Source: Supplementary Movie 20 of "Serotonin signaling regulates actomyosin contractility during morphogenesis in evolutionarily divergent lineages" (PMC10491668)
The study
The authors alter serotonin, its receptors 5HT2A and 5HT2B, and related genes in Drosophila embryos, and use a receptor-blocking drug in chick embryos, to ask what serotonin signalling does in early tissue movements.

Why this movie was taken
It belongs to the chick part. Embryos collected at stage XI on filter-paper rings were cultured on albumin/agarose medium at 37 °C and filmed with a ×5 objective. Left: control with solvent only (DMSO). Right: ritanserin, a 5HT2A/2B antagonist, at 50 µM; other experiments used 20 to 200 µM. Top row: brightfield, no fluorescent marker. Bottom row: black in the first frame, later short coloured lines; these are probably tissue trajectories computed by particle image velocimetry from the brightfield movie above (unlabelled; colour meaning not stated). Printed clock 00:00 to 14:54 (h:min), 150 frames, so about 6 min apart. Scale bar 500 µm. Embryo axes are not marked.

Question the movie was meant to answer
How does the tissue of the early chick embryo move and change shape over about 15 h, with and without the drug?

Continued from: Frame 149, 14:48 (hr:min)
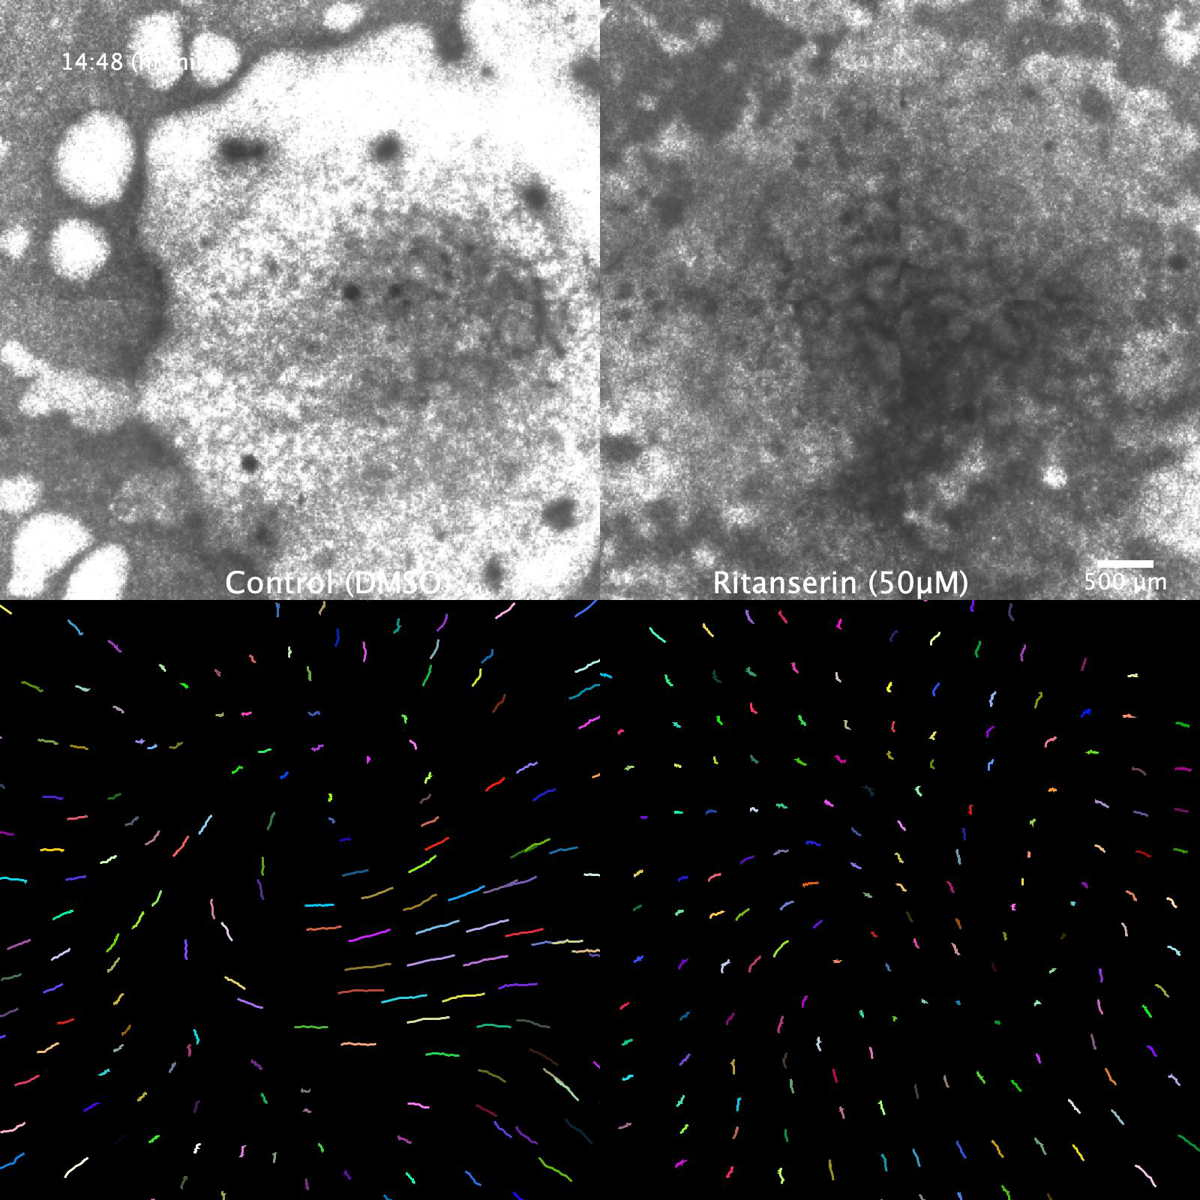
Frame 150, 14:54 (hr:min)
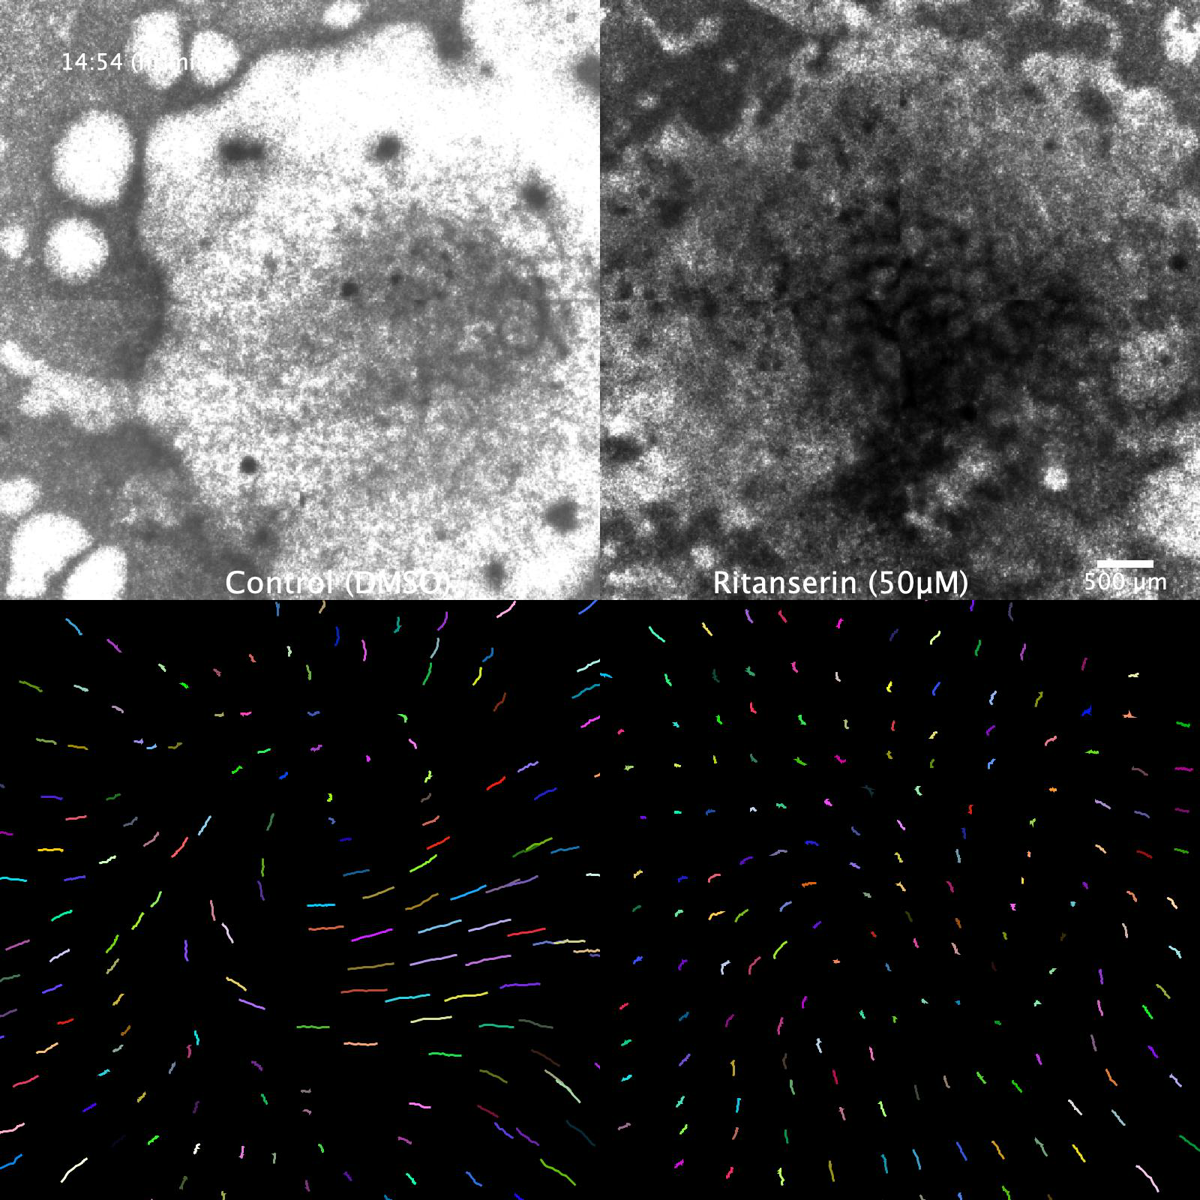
Neither blastoderm visibly reorganises in this last interval. The control's midline stream still points anteriorly, with tracks gaining perhaps 10–20 µm, so cell intercalation is probably still feeding it. The treated epiblast keeps its short, diverging paths.

The treated embryo's central patch darkens sharply, but the surrounding pellucida and opaca darken with it while the curved bands and small clearings hold their places. This is a contrast change, not thickening, yolk build-up or cell death. In the control, a small dark spot beside the tile seam seems to jump by about 100 µm, so stitching probably affects spots there; that weakens my suggestion of a layer uncoupled from the epiblast.

The control thus ends with strong directed flow but no distinct streak. The treated embryo ends with a forward stream about a quarter as fast, after a slow paired circulation that began later and never strengthened to match. That fits serotonin receptors supporting the contractility behind polonaise flow, but one embryo each cannot exclude delay, toxicity or off-target effects.

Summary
The chick epiblast is a sheet whose cells can spread outward and also circulate. In other work, circulation comes from myosin-driven intercalation near the posterior margin (PMC7511600), and 5HT2 receptors could support it through Rho. At 00:00 both blastoderms look pre-streak, and until about 02:00 both mainly spread. From about 03:00 the control epiblast starts a directed flow that turns in opposite senses on its two sides, and by 05:00–05:30 it has two unequal counter-rotating loops converging on a midline stream. The stream runs at about 2 µm/min by 07:42, over 3 µm/min by 11:42 and 4 µm/min later. After about 12:00 the loops weaken and the posterior rim moves outward, away from the stream. A granular zone, possibly lower-layer cells, is carried anteriorly, and no distinct streak appears. The ritanserin-treated epiblast starts the same pattern later and weakly: from about 05:30–07:00 tissue leaves its dark band, probably the posterior margin, at 0.5–0.8 µm/min, and both flanks return. These loops rotate at about a third of the control's rate until 11:42, then open into a forward fan at about 1 µm/min.

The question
The movie answers the descriptive question fairly clearly but the drug question only partly. Control tissue converges from the presumed posterior, streams along the midline and recirculates laterally (05:30, 07:42, 11:42), then combines forward streaming with expansion (14:54). Treated tissue makes a slow, paired version of that circulation (07:36, 09:48, 11:42) and never reaches the control's speed. This fits 5HT2A/2B signalling supporting contractile, intercalation-driven flow, with blockade here weakening it rather than abolishing it. Delay alone explains it less well, because the treated flow stays level for hours while the control's speeds up. In the companion movies another control forms its stream only around 10:00 yet has strong loops by 13:00. However, there is one embryo per condition, the two differed at 00:00, and toxicity or off-target effects remain possible: a companion embryo at 200 µM barely spreads and sheds material at its rim. Neither cell intercalation nor myosin is visible, and tile seams and contrast changes obscure any streak thickening.

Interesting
Spreading and polonaise flow appear partly separable: the treated translucent area enlarges substantially while its rotation stays about a third of the control's. In other chick embryos, marginal expansion and mesendoderm intercalation can be blocked independently (PMC12137940), so intercalation may depend more on these receptors. Confidence is moderate; measure area strain and rotation in many embryos across doses, with drug washout.

The treated dark band deepens and moves about 200 µm into the pellucida with the slow stream, ending as a central patch. It could be a thickened posterior midline that convergence builds but fails to extend, or retained yolk. Late in the movie it develops a mesh like the one the control carried forward from about 12:06. Confidence is low, because seams and contrast interfere; label hypoblast and epiblast separately, and stain for streak markers.

In the control opaca, translucent pockets appear by 09:48 and become large and round by 14:54, while the treated embryo shows only smaller, irregular clearings. They could be fluid-filled spaces or yolk-depleted tissue, and may reflect epithelial transport or developmental stage. Confidence is high that they form, low on cause; test with optical sections, tracer dyes and ion-transport inhibitors.

